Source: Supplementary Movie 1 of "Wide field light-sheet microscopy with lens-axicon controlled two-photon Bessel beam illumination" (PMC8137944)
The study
The authors build a two-photon light-sheet microscope with a long, thin Bessel beam of adjustable length, and test it on living medaka fish (Oryzias latipes), from embryos to juveniles, for wide-field, fast and long-term imaging.

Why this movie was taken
It is part of the test of multi-day imaging of one developing embryo. A dechorionated transgenic FLT4-EGFP embryo, untreated, is held in a hollow 1% agarose gel filled with dilute seawater. Green is EGFP, which the paper says is expressed in lymphatic endothelial cells. Single panel, a 3D reconstruction in dorsal view; Supplementary Movie 2 is the lateral view. Volumes were recorded every 5 min (2 µm steps, 100 ms per slice, stage moving continuously). The movie has 76 frames and the printed clock runs from 80 to 155 hours post fertilization (hpf), so frames are about 1 h apart. Scale bar 200 µm. No structures are labelled in the frames, and the head and tail ends are not marked.

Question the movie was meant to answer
How do the EGFP-positive cells and the structures they form change in position, shape and brightness across the embryo over this period, and does this differ between regions?

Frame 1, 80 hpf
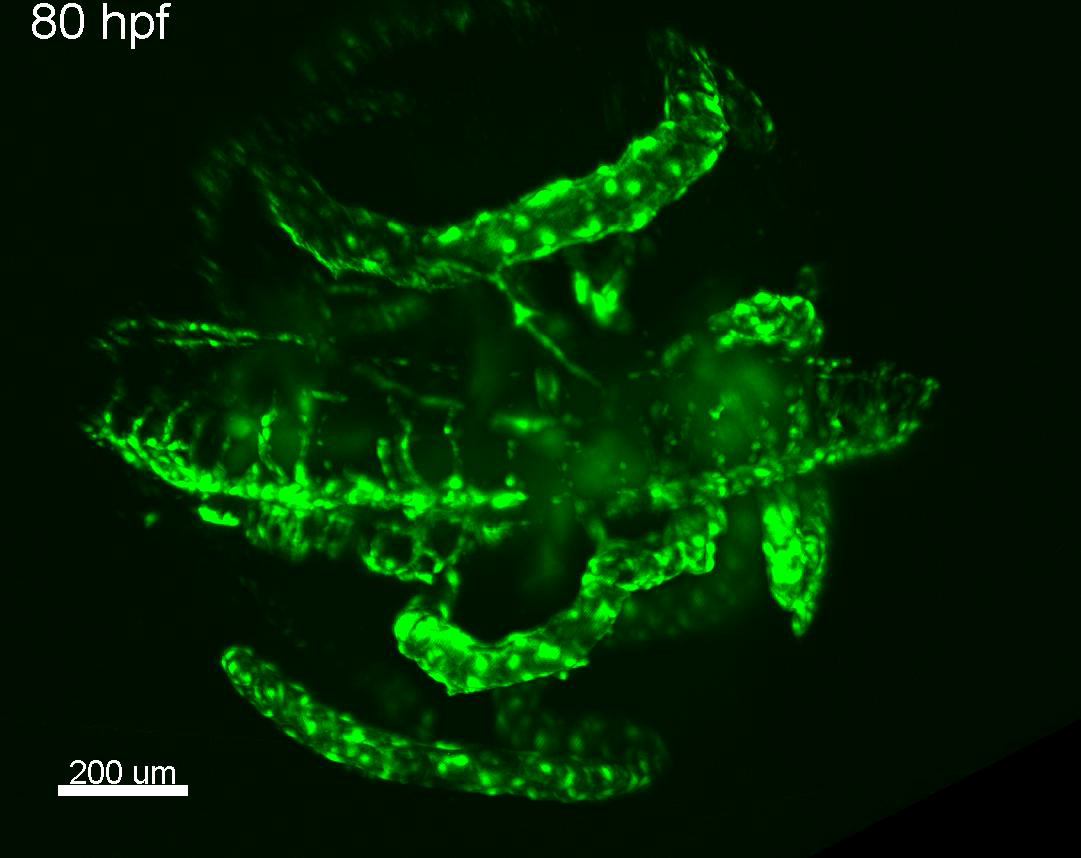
The system is the forming vasculature of a living medaka embryo, still wrapped around its yolk several days before normal hatching. FLT4 encodes VEGFR3, the receptor through which VEGF-C drives sprouting, migration and survival of lymphatic endothelium. In zebrafish, an flt4 reporter marks both veins and lymphatics [PMC8205915], so EGFP here need not mean that a vessel is already lymphatic. The reporter shows promoter activity plus lingering EGFP, not flow or receptor signalling.

At 80 hpf the labelled network is already extensive. Wide tubes sweep across the flanks, their walls speckled with bright spots that are probably endothelial cell bodies; their breadth and position suggest veins carrying blood over the yolk to the heart. Along the body axis, a dense longitudinal tract gives off thin, regularly spaced branches on one side, resembling intersegmental vessels growing from an axial vein. Beside it, cells form small mesh-like loops, probably a plexus yet to be remodelled. On the other side of the axis, a thin double row of cells runs roughly 300 µm from the plexus end and fades out, perhaps a second longitudinal vessel just starting. A separate connecting strand with a bright, angular cell body runs from a wide tube toward the midline, either a sprout or a narrow connecting vessel.

Multi-day imaging will test whether these regions grow, remodel or lose reporter activity on different schedules.

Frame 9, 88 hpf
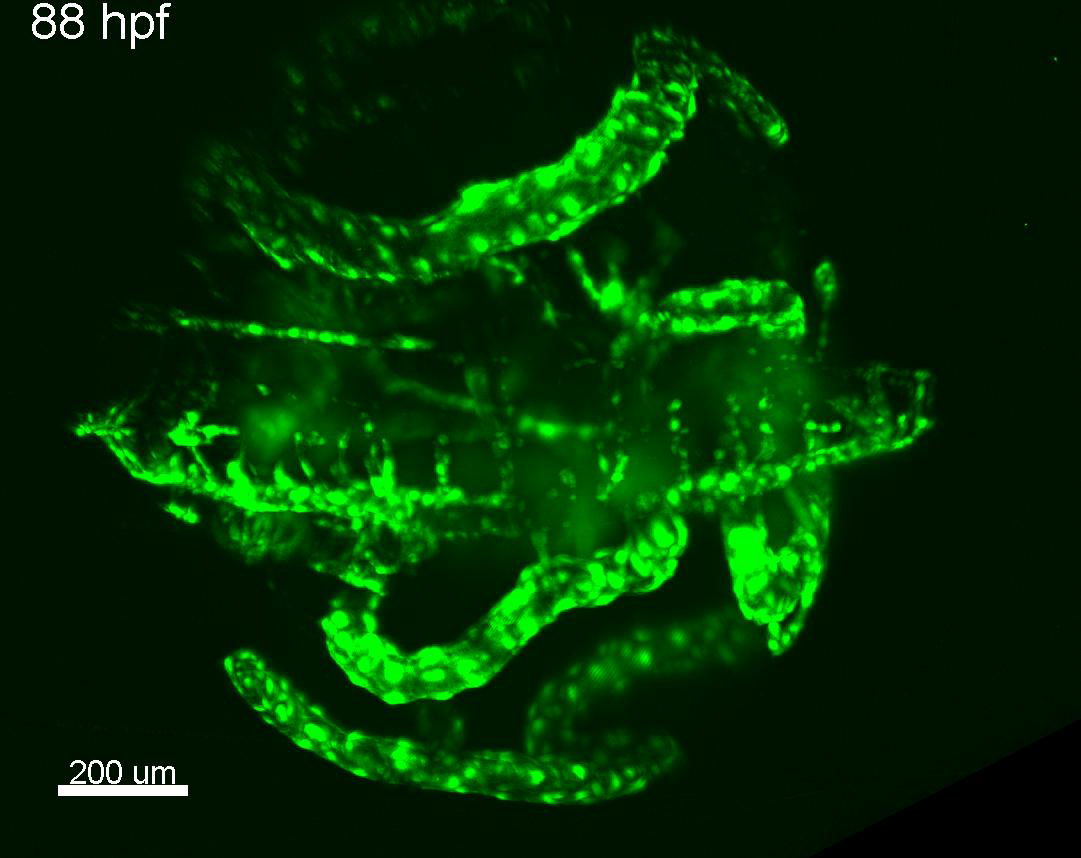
The trunk is growing along the yolk and carrying the large veins with it. The mid-trunk axial branches and the near half of the vein beside the plexus slide about 110–120 µm toward the plexus end in 8 h; the vein's other end moves about 80 µm, and its stepped bend relaxes into a smooth S. The slide dies away toward the far end of the trunk, which hardly moves, so whole-embryo drift does not explain it and uneven lengthening of the body is the best reading. The plexus end seems steadier from above mainly because the body curves down over the yolk there. Wall cells of the outer vein on the same flank shift about 60 µm or less, so the yolk surface follows only in part.

On the opposite side of the axis, the thin double row of cells gains about 150 µm at its leading end, against the slide of the trunk. Endothelial migration would explain this, although cells switching on the reporter in place would look similar. On that flank, a compact cluster elongates until two cell-lined walls flank a darker core, consistent with a tube, although turning could also expose a lumen. The connecting strand breaks into fragments, suggesting regression or loss of reporter rather than an advancing sprout. Some axial branches look shorter, possibly from body roll. Background brightened too by 88 hpf, so the overall gain is not evidence of stronger FLT4 promoter activity.

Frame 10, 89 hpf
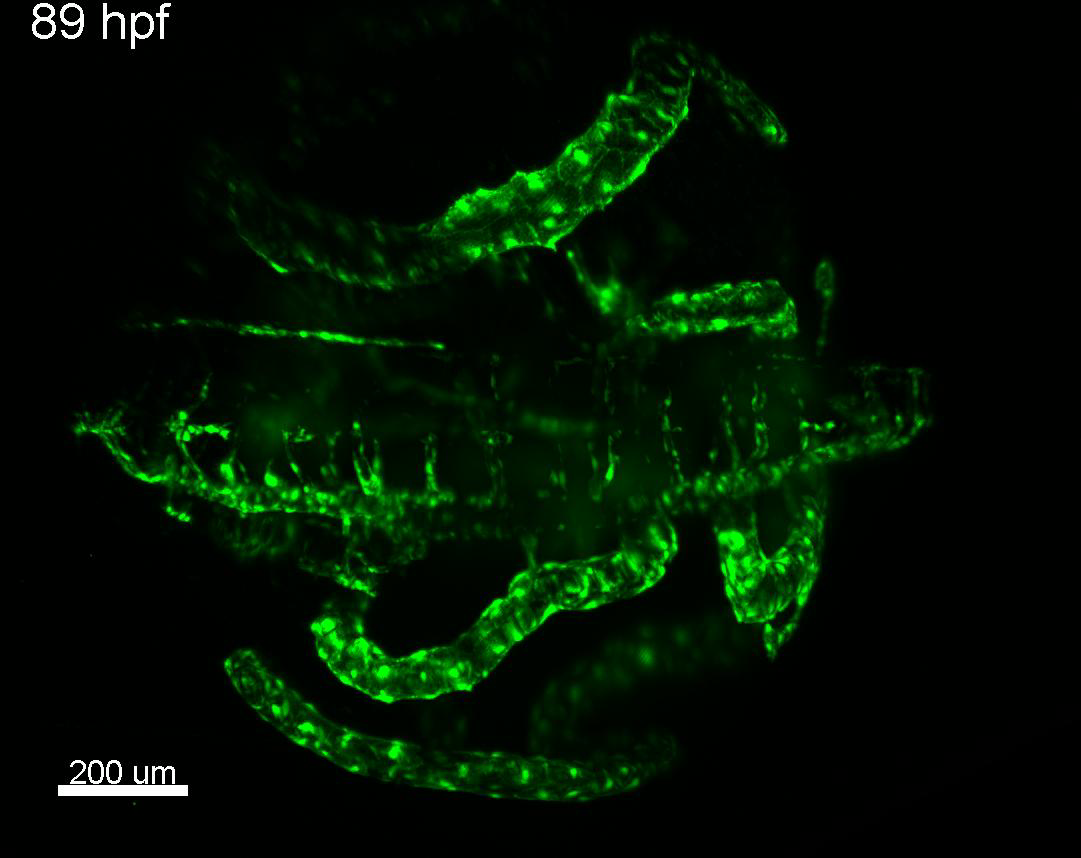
The network keeps its layout over this hour, while the trunk shifts slightly relative to the yolk. The mid-trunk axial branches, the vein beside the plexus and the double-walled tube on the opposite flank all move about 15–20 µm toward the plexus end, while the outer vein and the end of the axial tract nearest the plexus shift less than 10 µm. This is the same direction and pattern as over the previous 8 h, so it is probably the trunk's continuing slow slide rather than endothelial migration.

Signal and background dim together as detail sharpens everywhere, so the apparent thinning is optical, not regression or promoter shutdown. The clearer view shows flattened endothelium: bright, probably perinuclear cell bodies joined by fine processes or cell edges, with streaks crossing the vein wall. The axial branches now appear as slender strands of elongated cells, so the beads at 88 hpf were partly blur and do not establish shortening.

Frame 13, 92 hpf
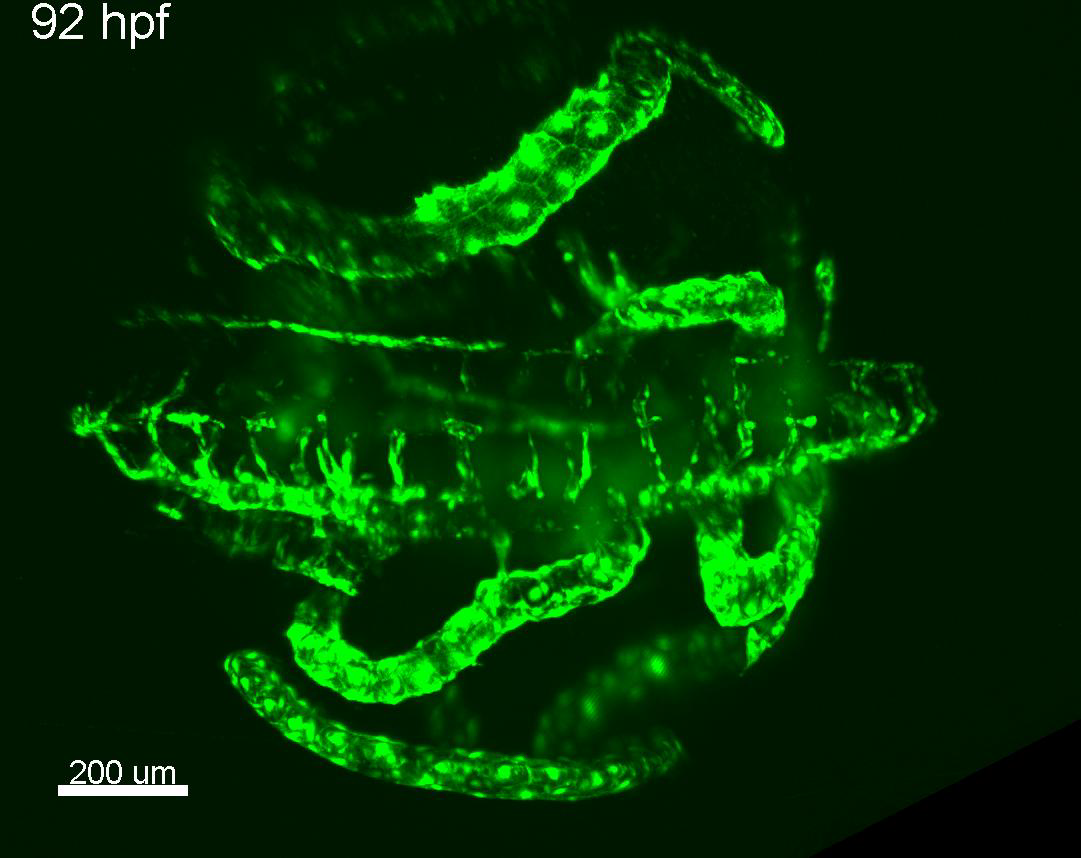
The slender endothelial strand beside the body axis keeps lengthening. Its leading end gains about 90–100 µm in 3 h although the neighbouring mid-trunk branches shift about 50 µm the other way, and it heads toward a faint, broken line of cells. Migrating endothelial cells could be extending or joining a longitudinal vessel. Its lymphatic identity is unproven, and a body roll, or dim cells revealed by the higher display gain at 92 hpf, could exaggerate the advance.

The mid-trunk and adjoining veins again slide together toward the plexus end. Neighbouring mid-trunk branches have also moved about 6–10% farther apart since 88 hpf, which favours lengthening of the segments over bending or independent vein migration. In the large opposite-flank vein, polygonal cell borders show a continuous endothelial sheet. Signal and background rise together by 92 hpf, so promoter activation cannot be inferred.

Only a faint remnant is left of the connecting strand that fragmented by 88, so regression or loss of reporter remains the better reading. The bright cell with two processes nearby is a different, deeper cluster that was already beside it at 80 hpf.

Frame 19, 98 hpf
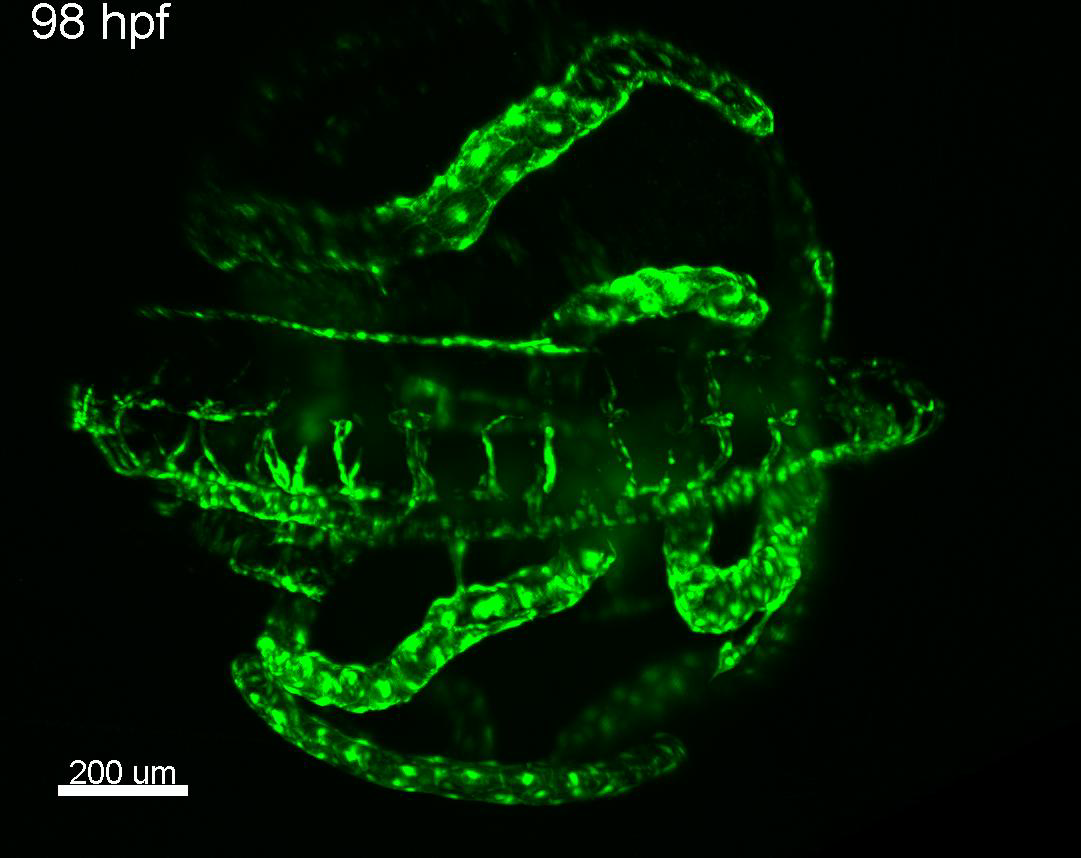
The slender strand beside the body axis keeps lengthening, and the case for real growth is now stronger. Its leading end advances about 130–140 µm over 6 h, while the mid-trunk branches slide 50–80 µm the other way, so it passes about two branch intervals. It does so although the display is dimmer at 98 hpf than at 92, so higher gain cannot explain the advance. Its overlapping tip segments and beaded length suggest endothelial cells migrating in file, possibly along the faint cells ahead. In zebrafish, trunk lymphatic cells need the segmental arteries to migrate [PMC9042226], but the strand's identity here is unproven; progressive reporter activation in cells already in place is an alternative.

Near the plexus, arms at the branch tips, short separate pieces at 88–92, have linked into a nearly continuous longitudinal line, the first part of the tip vessel. The mid-trunk carries the vein beside the plexus with it, and its branches stand about 12% farther apart than at 92, so segment lengthening still explains the slide. On the opposite flank, the polygonal endothelium of the large vein shifts up to 80–90 µm along most of its length and much less at its far bend, so the vessel is probably being pulled or tilted. The neighbouring short tube loses its forked end and looks longer, probably from turning, though remodelling is possible.

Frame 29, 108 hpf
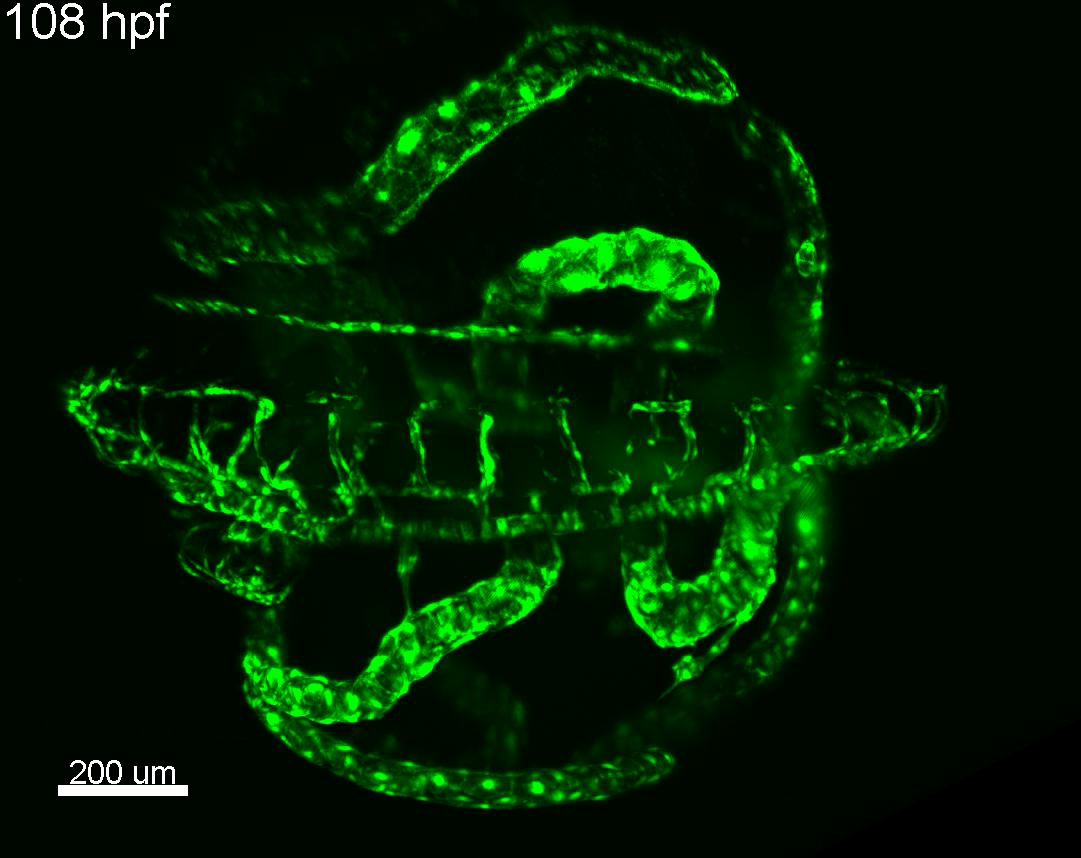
The slender strand keeps lengthening beside the axis, but not evenly. Its leading end gains about 90 µm by 103 hpf, almost stalls until 106, then seems to leap roughly 100 µm by 108 as separate bright cells appear beyond a gap. The early advance fits migration. The late jump may instead be scouts that moved ahead, or resident cells newly visible or switching on the reporter. The crowded segments near the former tip also thin, as if cells spread along the track.

Meanwhile, the axial branches are sending out sideways arms at their tips and bases. Some link neighbours, probably building longitudinal vessels, as zebrafish segmental vessels do. One tip bridge is continuous at 100–101 hpf but broken by 103, so connections may be provisional.

The mid-trunk drifts steadily, about 95 µm in 10 h. The opposite-flank "short tube" is now an arch with two deeper limbs, resembling the U-shaped vein across the body. That corrects my elongation reading: it was largely a loop turning into view.

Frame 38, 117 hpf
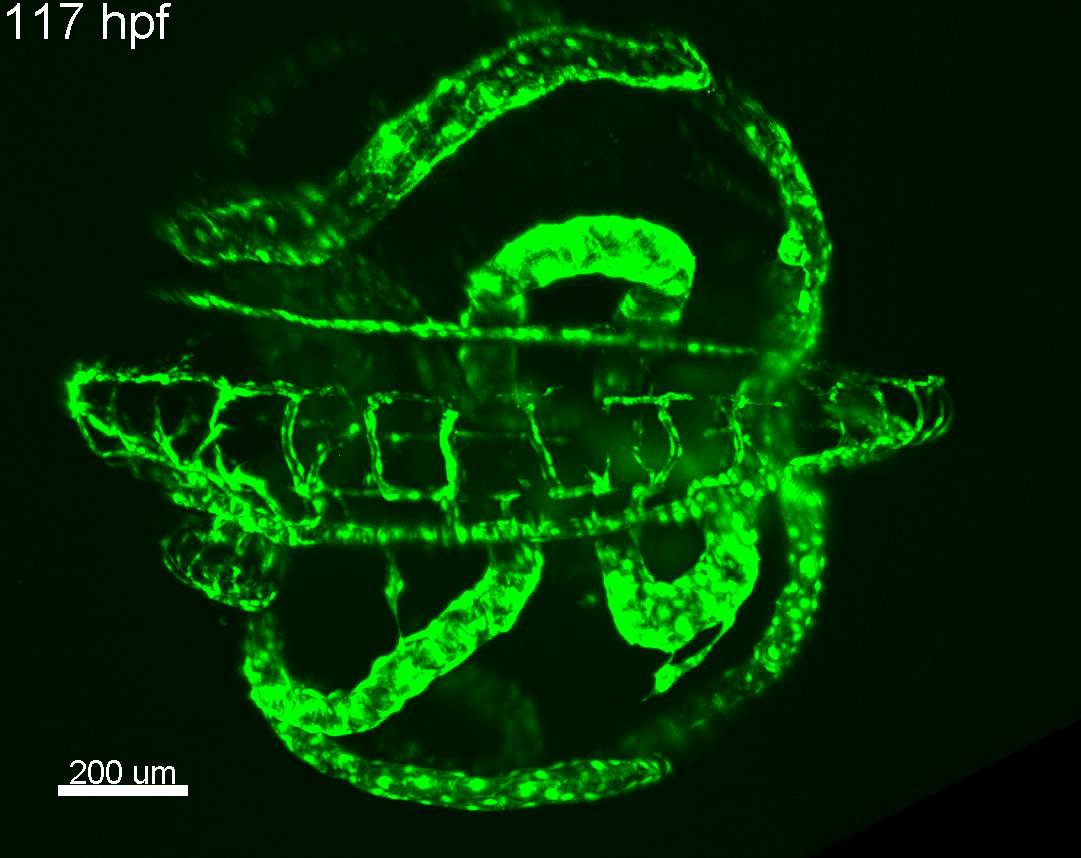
The endothelium is now mostly closing gaps. The bright cells that stood ahead of the slender strand become part of one beaded line by 114 hpf, while its far end creeps forward only about 80–100 µm in 9 h and reaches the large vein crossing the body. The apparent leap by 108 was therefore at least partly separate cells being linked, by migration, spreading or late reporter activation. Whether the strand joins that vein or passes over it is unclear.

The axial branches are also becoming a ladder. Near the plexus, tip arms now span neighbouring branches; farther along, a branch that was interrupted near its base at 108 runs down to the axial tract by 116. A basal bridge carries a cell with spiky processes, probably an active sprout. A faint thread crosses branches midway at 117, possibly another longitudinal route, though higher gain may have revealed it.

Mid-trunk branches drift another 60 µm. Vessels and background brighten together, so promoter activity cannot be compared.

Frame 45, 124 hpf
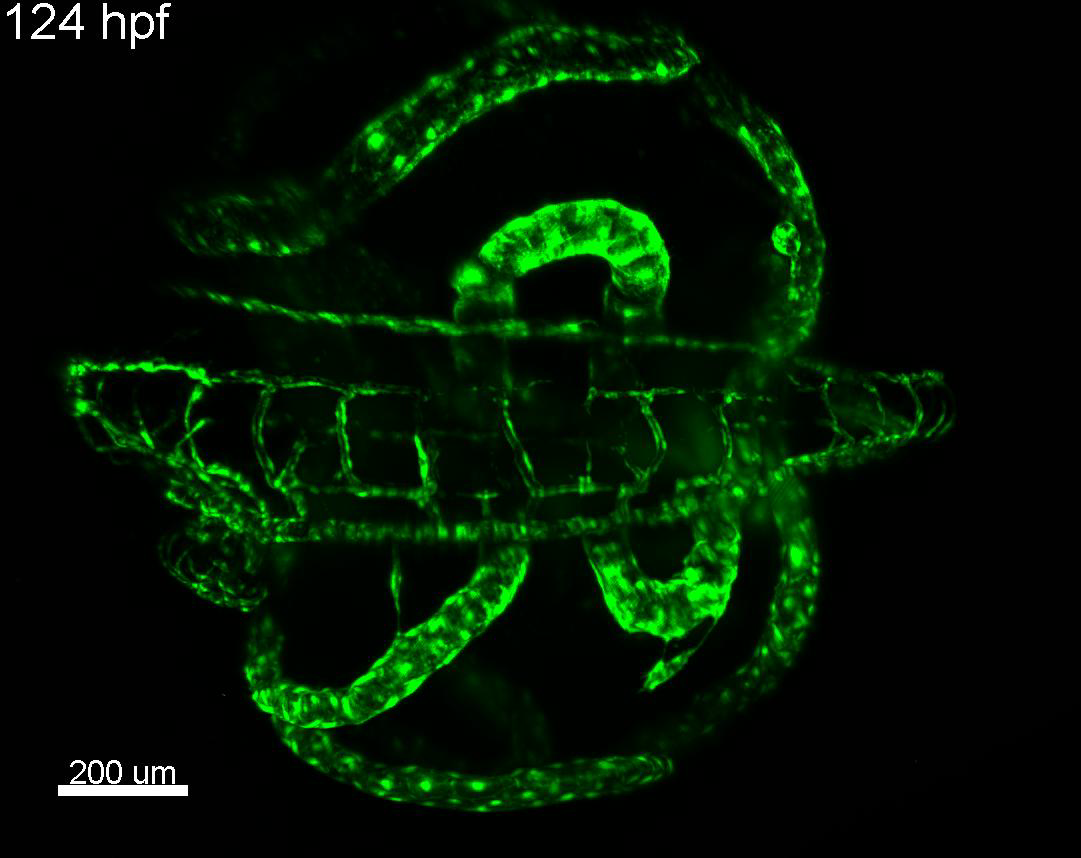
The axial ladder is being edited, with one rung apparently growing and another withdrawing. Between two widely spaced branches, the spiky cell on the basal bridge trades several short spikes for one dominant upright process by 122–124 hpf. This process points toward the near end of a tip bridge but has not reached it. That is how a sprouting tip cell behaves once it settles on a direction, probably under VEGF-family guidance. Two branches nearer the plexus, the thickest and brightest branch does the opposite: its upper end, just below the tip line at 116–117, tapers and drops about 40 µm by 124, leaving a pointed stump with short side spikes. It probably failed to join the tip line and is retracting. Closer still to the plexus, neighbouring tip arms form an almost unbroken line. The thread crossing midway persists on a dimmer display, so higher gain did not create it.

On the long slender strand, a bright, tapered segment appears by 119 and its pointed front advances against the trunk's drift, perhaps a second cell following the established track.

Mid-trunk branches slide another 40 µm with the arched vein, while the outer veins barely move. Vessels and background brighten around 120, then dim together, so reporter loss cannot be inferred.

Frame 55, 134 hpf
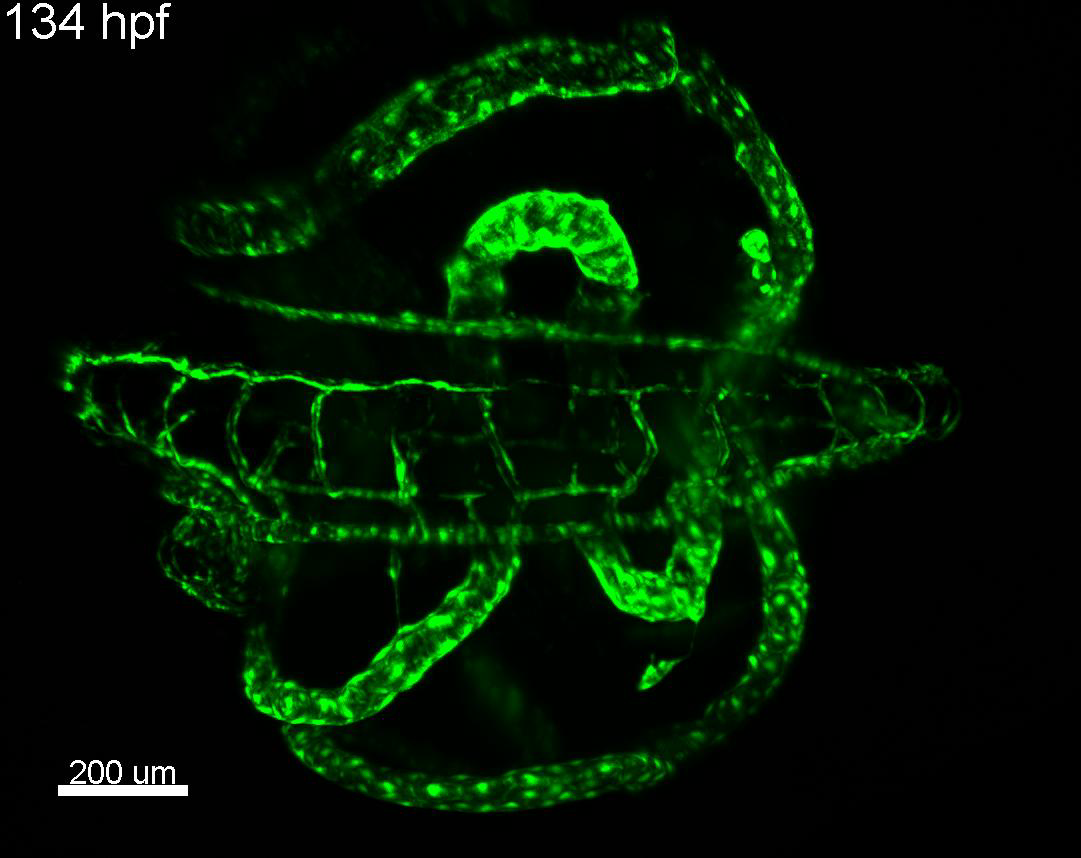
The endothelium along the branch tips is consolidating into one longitudinal vessel from the plexus side outward. Between 124 and 134 hpf, its scattered arms become a thicker line, and a bright segment bridges a former gap to reach the next mid-trunk branch. This line brightens relative to neighbouring branches, so display gain alone cannot explain it; added or thicker cells, or stronger reporter expression, could. Farther along, the line stays thin.

At the base, the bridge closes its gap to the next branch by about 131. The spiky cell, however, shrinks back to a stub from 126–127, so my missing-rung reading was premature: this sprout probably retracted without a partner. The stump of the thick branch does not grow back either.

The long strand's cells now continue past the crossing vein, favouring passage across it over ending there.

Mid-trunk branches drift about 30 µm more. On the outer vein, a ring-shaped group of cells about 40 µm across, already visible in the wall at 108, now stands out from the vein's inner side with smaller spots beside it; it looks like an outpocketing brought into profile as the vein shifts. On the deep bend of the arched vein, an elongated cell that lay along the wall until about 124 is left behind as the bend pulls away, and by 134 only a thin process joins them.

